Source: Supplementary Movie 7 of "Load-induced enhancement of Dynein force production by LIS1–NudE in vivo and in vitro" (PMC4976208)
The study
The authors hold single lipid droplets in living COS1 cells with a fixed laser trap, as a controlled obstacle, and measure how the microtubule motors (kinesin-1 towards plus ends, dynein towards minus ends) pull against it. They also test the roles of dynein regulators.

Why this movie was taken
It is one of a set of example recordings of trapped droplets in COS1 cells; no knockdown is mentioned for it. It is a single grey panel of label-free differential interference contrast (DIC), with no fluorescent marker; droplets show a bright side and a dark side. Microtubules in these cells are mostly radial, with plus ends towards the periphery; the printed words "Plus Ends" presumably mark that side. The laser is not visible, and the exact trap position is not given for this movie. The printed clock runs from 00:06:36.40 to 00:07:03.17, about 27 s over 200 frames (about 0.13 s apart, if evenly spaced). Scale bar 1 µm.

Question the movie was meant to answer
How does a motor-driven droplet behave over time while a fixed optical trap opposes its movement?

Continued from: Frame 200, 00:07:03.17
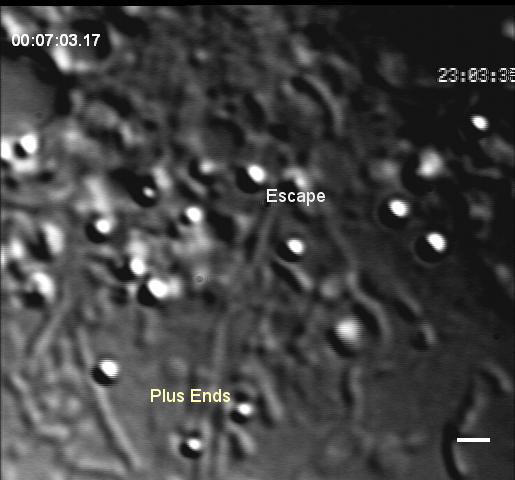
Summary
Kinesin-1 and dynein can haul a lipid droplet in opposite directions along microtubules, and a laser trap acts as a spring opposing whichever motor is pulling. One droplet first runs about 0.8 µm away from the plus ends, most likely hauled by dynein. At 06:39.07 the whole cell shifts about 4 µm, probably a stage move bringing that droplet to the laser, and from 06:39.34 the authors mark it as trapped. It creeps about 0.2 µm away from the plus ends, holds for over 1 s, then between 06:41.75 and 06:43.35 jumps back within 0.3 s to where it began, as if the motors let go. It then rests for roughly 12 s while other droplets keep moving, except for a slip of about 0.09 µm towards the plus ends near 06:50.7 that also snaps back. From about 06:54 it creeps slowly in the first direction again, reaching 0.25 µm by 06:57.56. It holds briefly, speeds up and is marked as escaped by 06:58.90, about 0.55 µm out. It continues with pauses to about 1.7 µm from its resting place, with no return by 07:03.17.

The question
Partly. Under the trap, this droplet makes a slow outward pull, stalls, recoils, rests for a long time, then pulls again and escapes, both large pulls being away from the plus ends. The frames from 06:40.01 to 06:43.35 show the failed pull, those to 06:53.92 the rest, and 06:55.70 to 07:02.90 the successful pull and run. Fast returns to one spot from both sides make that spot the likely trap centre. The neighbours' small or opposing movements argue against shared flow. The movie does not give the trap's stiffness or force, or show that laser power stayed constant. DIC does not identify the motors, so dynein is inferred from direction. Another recording of the set shows a similar rest of about 11 s, a slow creep and an escape away from the plus ends. Two single recordings with LIS1 or with NudE and NudEL knocked down show only small excursions and no escape. These few examples cannot show how typical the sequence is.

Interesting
1. The droplet fails once, rests about 12 s, then escapes. In these cells, dynein's force and especially how long it holds on are known to rise over successive attempts under load, usually visible from the second or third attempt, and this needs LIS1 and NudEL (PMC6335402). The holding-on at 0.25 µm fits that, but one droplet could also simply have been luckier the second time. The sequence is clear; the cause is a guess. Releasing the trap for varied times between attempts could show how long such strengthening lasts.

2. An unmarked droplet near the plus-end label steps minus-ward, then gives back about half by 06:52.85, and the trapped droplet itself slips plus-ward and back. Kinesin-1 may act in each case, or stretched or shifting cytoplasm may be responsible. I am fairly sure of both movements, not of their cause. Inhibiting kinesin-1, or imaging microtubules and intermediate filaments, would help separate these.

3. Droplets in the crowded and thinner regions repeatedly meet, and some later separate (06:52.85, probably 06:57.56). Their surface coat may resist fusion, but they may only overlap in depth. I am confident for the pair seen separating by 06:52.85 that they had not fused, but unsure they touched. Three-dimensional imaging with a neutral-lipid dye and a coat-protein marker could test contact.

